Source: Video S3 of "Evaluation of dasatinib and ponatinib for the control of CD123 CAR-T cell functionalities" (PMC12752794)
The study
The authors make human T cells carrying a third-generation chimeric antigen receptor against CD123 (CAR123). They test in culture how two tyrosine kinase inhibitors affect these cells' activity towards leukemia cells and towards endothelial cells, which express CD123 at a low level.

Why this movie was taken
It belongs to a real-time Incucyte S3 assay. HMEC-1 human endothelial cells, seeded 24 h earlier, are co-cultured with CAR123 at a 1:1 ratio in medium conditioned by CAR123 and CAL-1 leukemia cells. File order points to the condition without dasatinib; a matching movie has 50 nM dasatinib, and the frames carry no treatment label. HMEC-1 are pre-stained with CellTracker Deep Red (red). Cytotox Green in the medium marks dead cells (green); red and green together appear yellow. CAR123 are not given a colour of their own. Single panel, 10x, one image every 2 h; printed clock 0 h to 2 d 2 h. Scale bar 400 µm; field 1.75 x 1.29 mm.

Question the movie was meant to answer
What happens to the endothelial cells over about two days with CAR123, and does their viability change?

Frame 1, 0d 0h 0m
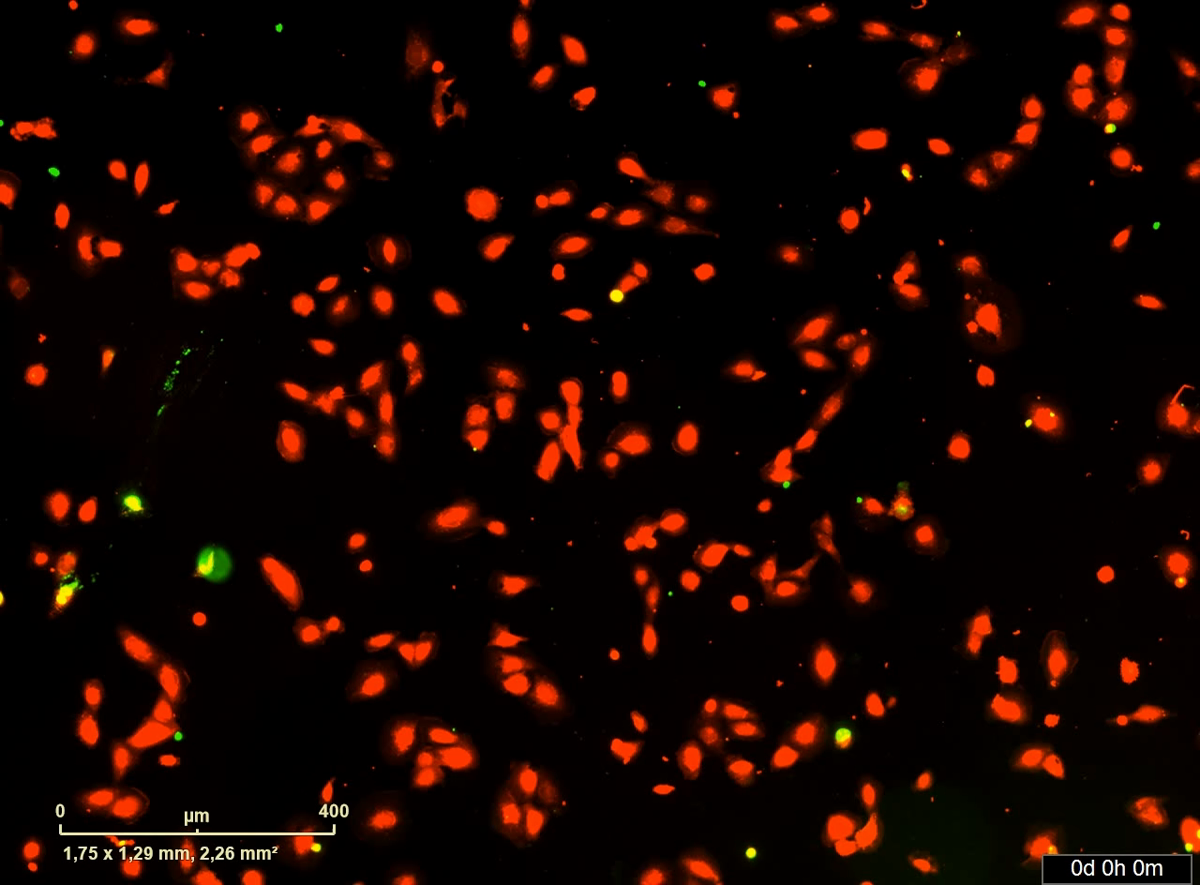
The endothelial monolayer is still young, sparse and almost entirely alive at the start of the co-culture. HMEC-1 cells seeded a day ago have attached and sit singly, in short chains or in small islands. Many are elongated or have thin, faintly stained margins around a bright cell body, as expected of adherent, spread cells, and wide gaps remain because the layer is subconfluent.

The CAR123 T cells, added about one per endothelial cell, carry no label and cannot be seen. When a CAR binds CD123, signalling through Lck and ZAP-70 normally drives release of perforin and granzymes as well as cytokines. HMEC-1 carry little CD123, so direct recognition may be weak. However, the medium conditioned by CAR123 and CAL-1 cells probably contains IFN-γ and TNF-α, which can activate or injure endothelium and may raise its CD123. The experiment therefore tests on-target, off-tumour toxicity in an inflammatory setting, apparently without dasatinib's block on Lck.

Cytotox Green enters only cells with broken membranes. A few CellTracker-labelled cells take it up, a baseline of death probably left from seeding and handling. The small spots positive for Cytotox alone, about 10 µm or less, could be dead T cells or debris.

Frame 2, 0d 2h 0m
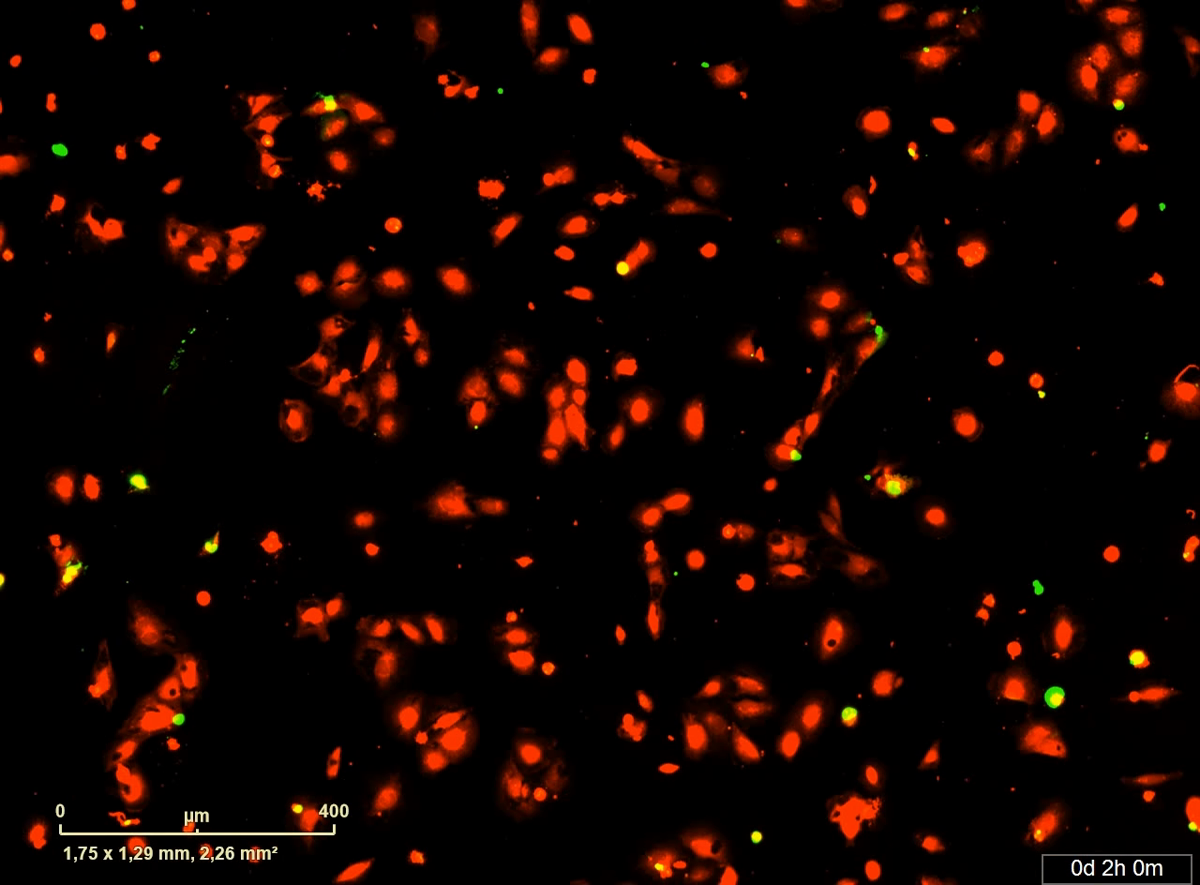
The endothelial cells are still mostly alive after two hours, but one island is already failing and many cells are changing shape. An island of about 11 spread HMEC-1 in the upper left has lost its inner left side and lower row. A gap now opens inside it, bordered by two rounded cells with Cytotox specks and one ragged, fragmenting cell, and a strong Cytotox body sits in its upper rim. A broad, flat neighbour below has also become a ball about 25 µm wide, with only a speck of Cytotox. Rounding comes first here and membrane leakage is slight. That is quick enough for perforin and granzyme killing by CAR123, but shock from the medium change, or late death of cells damaged during seeding, remains possible.

Several HMEC-1 now have round, dye-free holes or scalloped edges, clearest in a cell whose cytoplasm was unbroken at 0 h. At roughly 10-15 µm, the holes would fit unlabelled CAR123 cells pushing into or crawling under the endothelium. Large vacuoles could look the same, and contact alone would not prove CAR signalling.

Other cells have spread thinner or drawn in, perhaps by cytokine-driven cytoskeletal change as well as ordinary migration. Cytotox-positive bodies have increased only slightly overall.

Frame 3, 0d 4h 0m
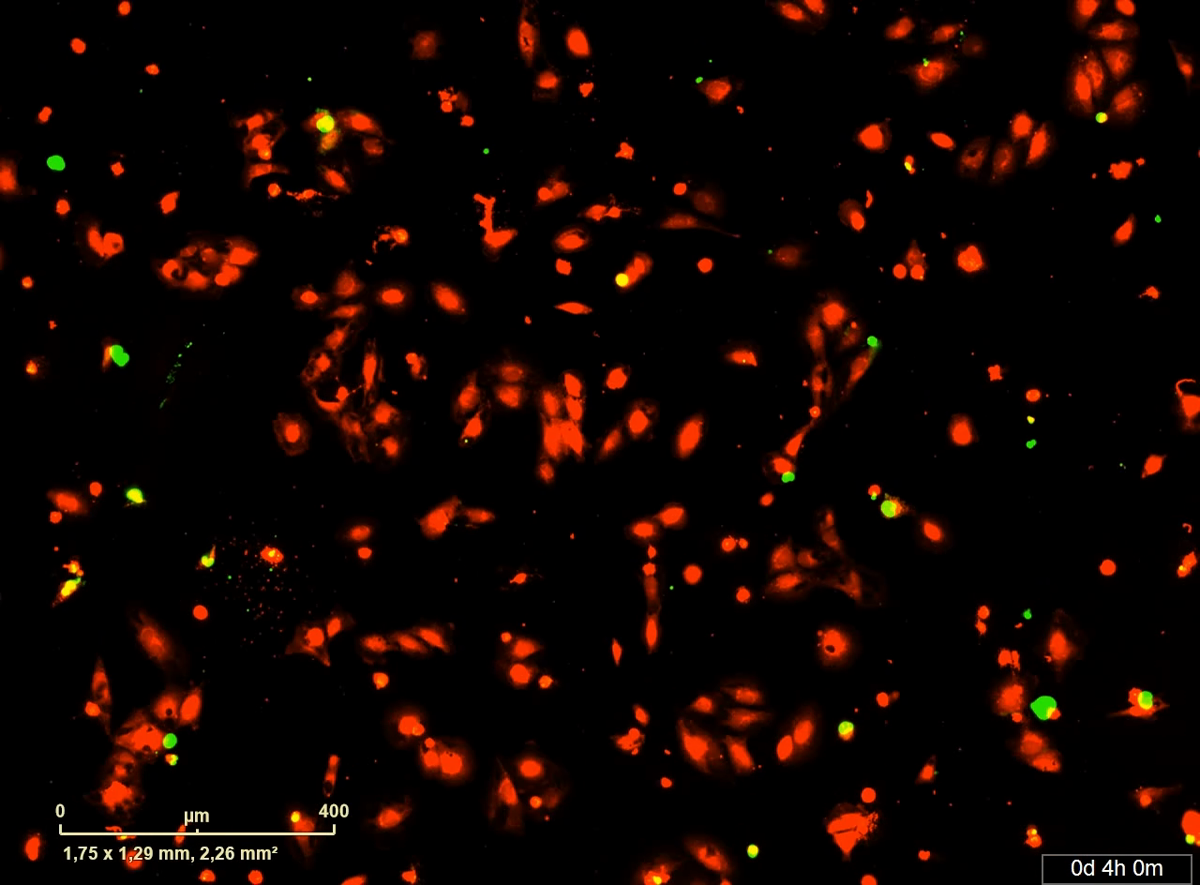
The endothelial cells are being deformed and damaged faster than they are losing membrane integrity. One compact, ragged HMEC-1 has stretched into a bent, branching form, and a round one now trails a fragmented tail. Another has shrunk within a halo of tiny CellTracker-positive particles, mostly without Cytotox. It has probably blebbed or torn its adhesions while retracting. Apoptosis would fit, since granzyme-triggered caspases can fragment a cell hours before its membrane leaks, but migrating cells also shed fragments.

The dye-free spaces are of two kinds. The two clearest round holes, one in the lower-left chain and one in an isolated spread cell, are still in the same cells two hours later, as a vacuole or a T cell lodged in or beneath the endothelium would be. A slit in another cell has closed and some scalloped edges have become crescents, which fits passing T cells or ordinary reshaping. T cells remain unseen.

Cytotox-positive cells have risen only modestly. A large positive body now abuts a small endothelial cell, and a dying cell in an upper island has rounded up. Elsewhere islands keep spreading and rearranging, so most endothelium is still viable and injury is patchy.

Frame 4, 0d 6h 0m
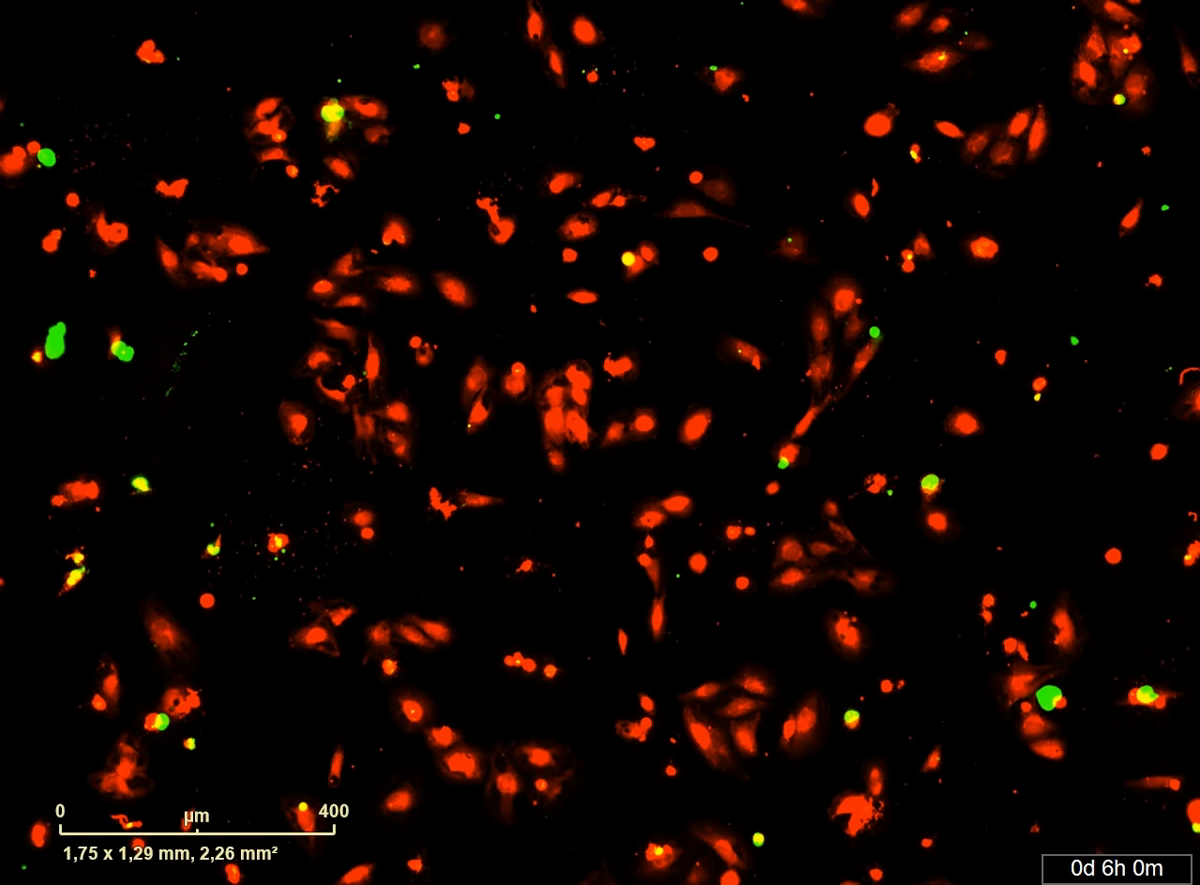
Some endothelial cells are now collapsing while their membranes are still largely sealed. A small group of HMEC-1 has become a row of tight round bodies with only a pinpoint of Cytotox, and another spread cell has pulled into a lobed, knobbly shape beside an intact neighbour. Caspase-driven actomyosin contraction could produce this rounding and blebbing, with granzyme from CAR123 or inflammatory cytokines as the trigger. Reversible contraction, for instance around a passing T cell, would look the same at this stage, particularly in the lobed cell.

The shrunken cell with the particle halo now carries clearer Cytotox spots, which strengthens the view that it was dying rather than migrating. A lower-left chain has also thinned and become ragged.

Cytotox-positive area is now nearly twice its 0 h value, but about two fifths of it lies in a few large bodies, and double-positive area is only about 4% of CellTracker area. One large new body positive for Cytotox alone may be a clump of dead T cells or other unstained cells, so it should not be counted as endothelium. Meanwhile, one lower island has spread further, and most HMEC-1 persist: injury remains local, with no general collapse of the layer.

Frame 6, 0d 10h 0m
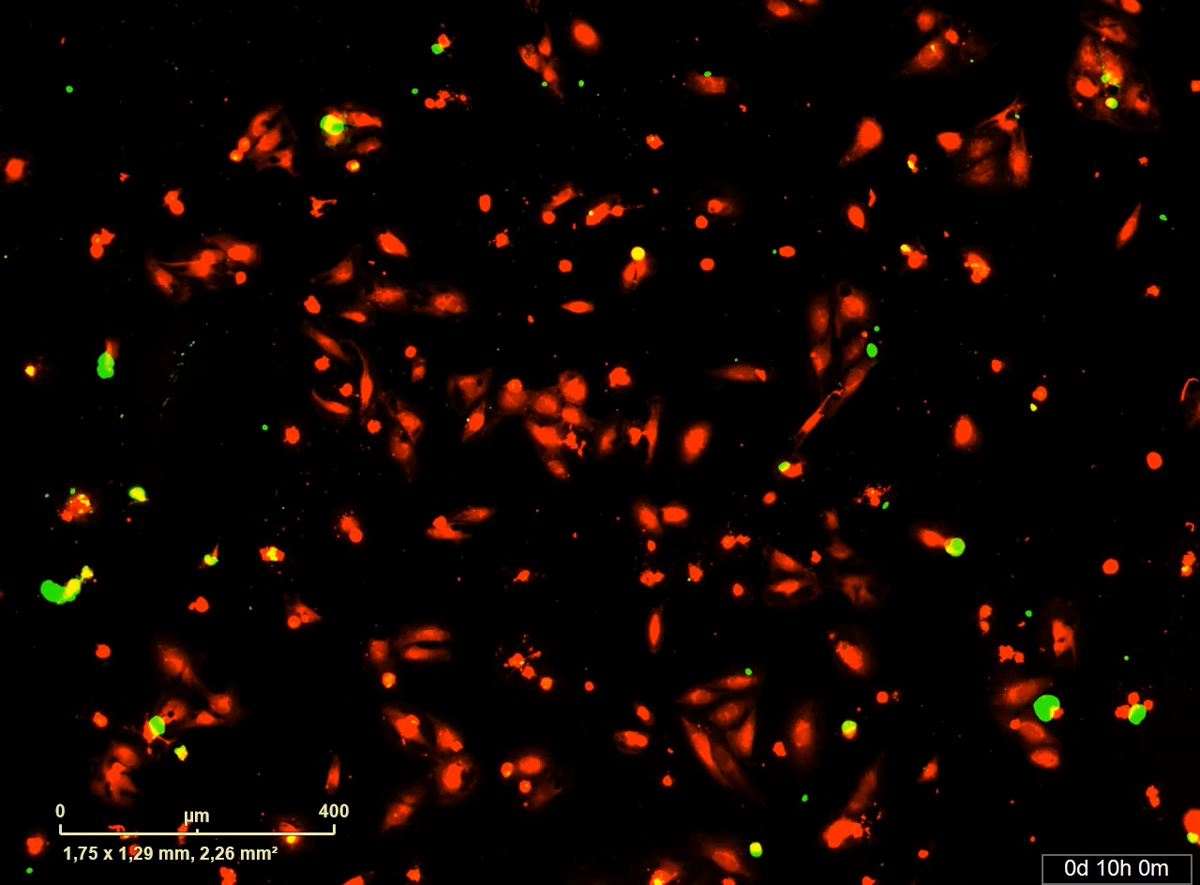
The endothelial cells now split into those that complete their collapse and those that recover. The row of round bodies has broken into ragged fragments, mostly without Cytotox, beside still-round cells; this favours apoptosis, in which caspases dismantle a cell before its membrane leaks. A compact HMEC-1 near the layer's left edge has become speckled with Cytotox and fragmented, so permeability there accompanied breakdown. The trigger, CAR123 granzyme or cytokines, remains unproven.

The lobed, knobbly cell took the other course: it had re-spread by 8 h and is now smoother. Such retraction can therefore be reversible, perhaps a transient contraction or the effect of a passing T cell.

The central island has loosened and spread to meet its neighbours, although one member looks torn, while another island lower in the layer has thinned into rounded cells. One large Cytotox-only body has left its place, as a loosely attached clump would. Cytotox remains sparse, and most endothelium survives.

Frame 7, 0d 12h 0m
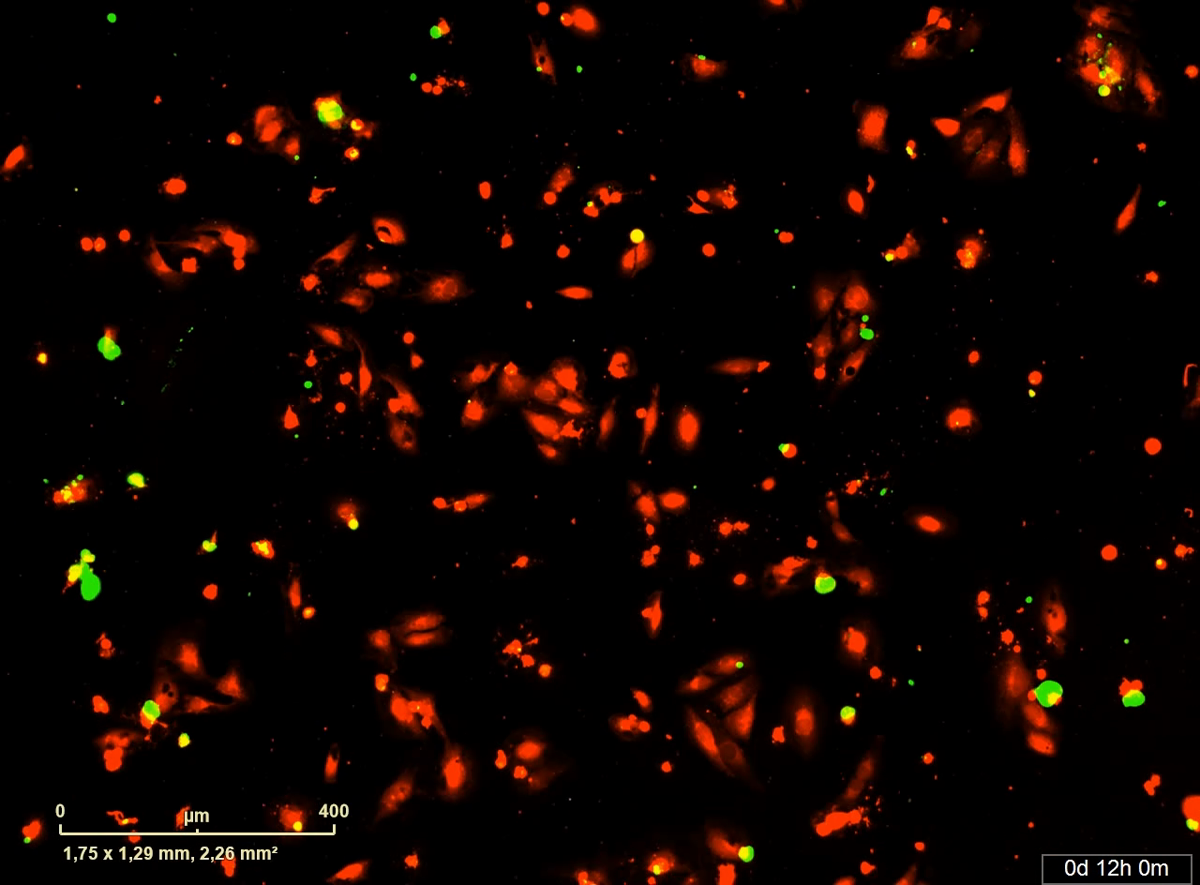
Injury is spreading among the endothelial cells, but membrane rupture still lags behind collapse. In the upper middle of the layer, two compact HMEC-1 groups have become ragged clusters of fragments, mostly without Cytotox. This fits apoptotic fragmentation with membranes still largely sealed, though dye leakage or poorly detected DNA could also keep Cytotox low. A ragged cell at the lower edge, surrounded by particles for hours, persists beside an elongated neighbour, so shedding can be prolonged.

Near the right-central island, a long, stretched cell is gone, having retracted or detached, and a neighbour beneath it has rounded up under a Cytotox cap. Dye-free holes in several still-spread cells, including a second one in a lower-left cell that already had one, could mark continued T-cell contact, though vacuoles remain possible.

A large Cytotox-positive body has left the side of an intact endothelial cell, and a similar one now sits on an island to its left. It may be the same drifting clump, so this need not be new death. The central island and the fan of spread cells below it persist, and one torn-looking HMEC-1 beside the central island is again a smooth spindle.

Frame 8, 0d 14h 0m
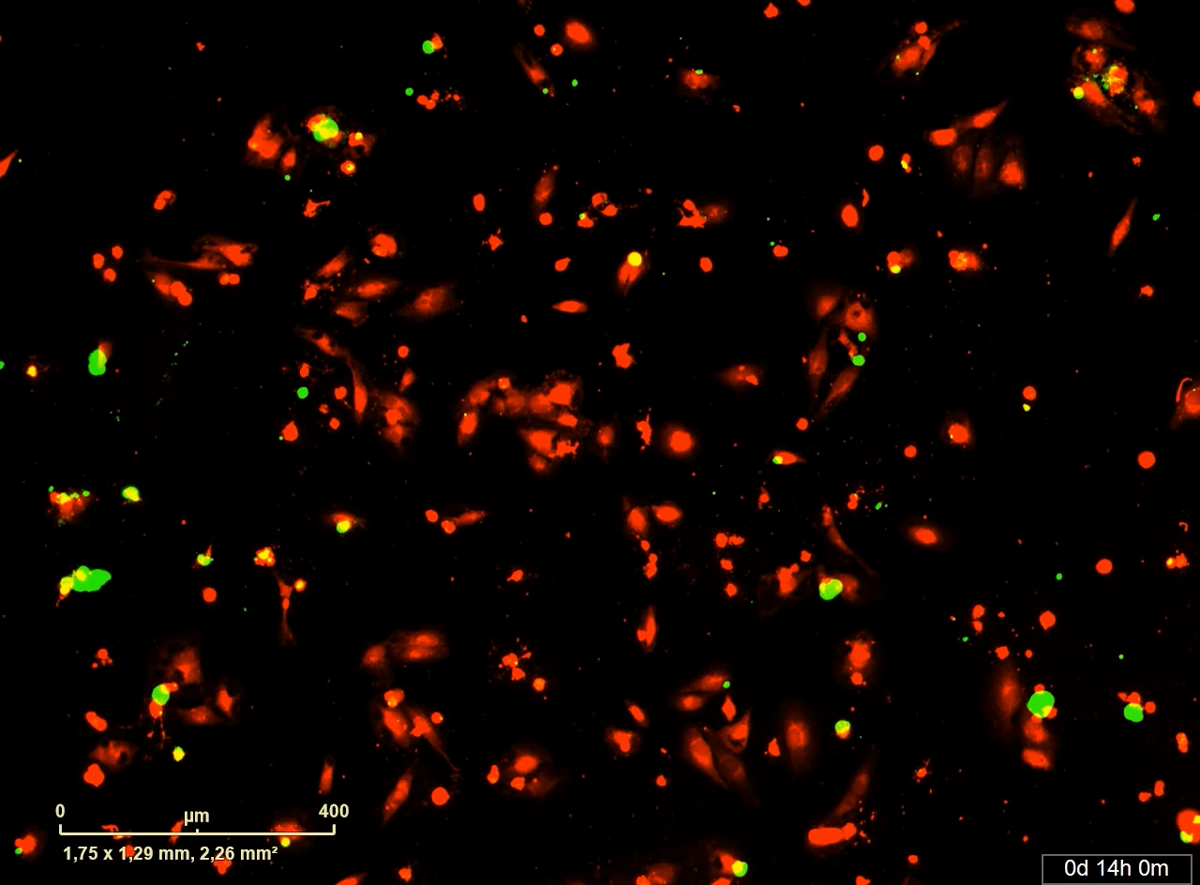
The endothelial cells keep contracting, and still few of them become permeable. One spindle beside the central island has shrunk to a ragged remnant without Cytotox, and the island's own margins have become more frayed. In the fan of spread cells below, one HMEC-1 has pulled into a small diamond and its neighbour has narrowed around a dye-free hole, so the damage is now reaching a group that had held together. Repeated T-cell contact or cytokine-driven actomyosin contraction could cause this; neither can be seen directly.

Not every contraction is fatal. The cell below the right-central island that I described as rounded under a Cytotox cap has re-spread into a spindle with the Cytotox body still attached. The cap was therefore probably a dead cell or fragment stuck to a living endothelial cell, and Cytotox overlap alone overstates endothelial death.

Total Cytotox has hardly changed, and many HMEC-1 remain spread, but fewer islands are intact.

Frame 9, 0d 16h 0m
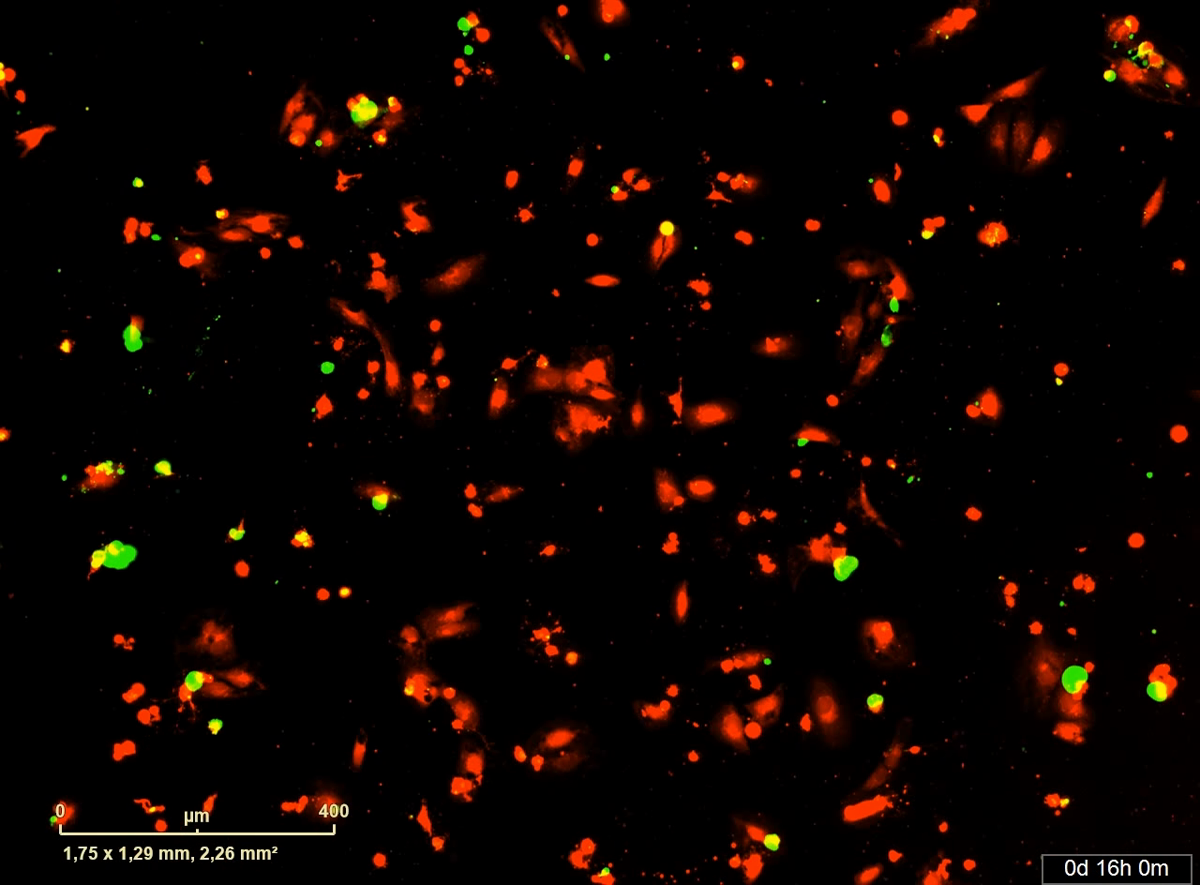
The endothelial cells are still rounding up without losing membrane integrity, and the fan of spread cells shows both collapse and recovery. One thin, well-spread HMEC-1 there has become a smooth sphere, and a neighbour just above has balled up against an elongated cell, neither with clear Cytotox. Rounding before detachment or early apoptosis is likely, although the sphere could be entering mitosis. The cell narrowed around a dye-free hole has closed it and spread again, as expected if a T cell had moved away, so that contact was survivable. Beside the central island, a compact cell has likewise elongated.

Elsewhere, two spread cells left of centre have drawn into compact bodies, the curved arm of the central island has broken up, and a branched, stretched cell near a Cytotox-positive neighbour has collapsed. Cytotox-positive area is about an eighth higher than at 14 h and nearly three times its starting value, but double-positive area is still only about 7% of CellTracker area. Endothelial adhesion is therefore failing faster than membrane integrity; whether CAR123 contact or cytokines drive it remains unresolved.

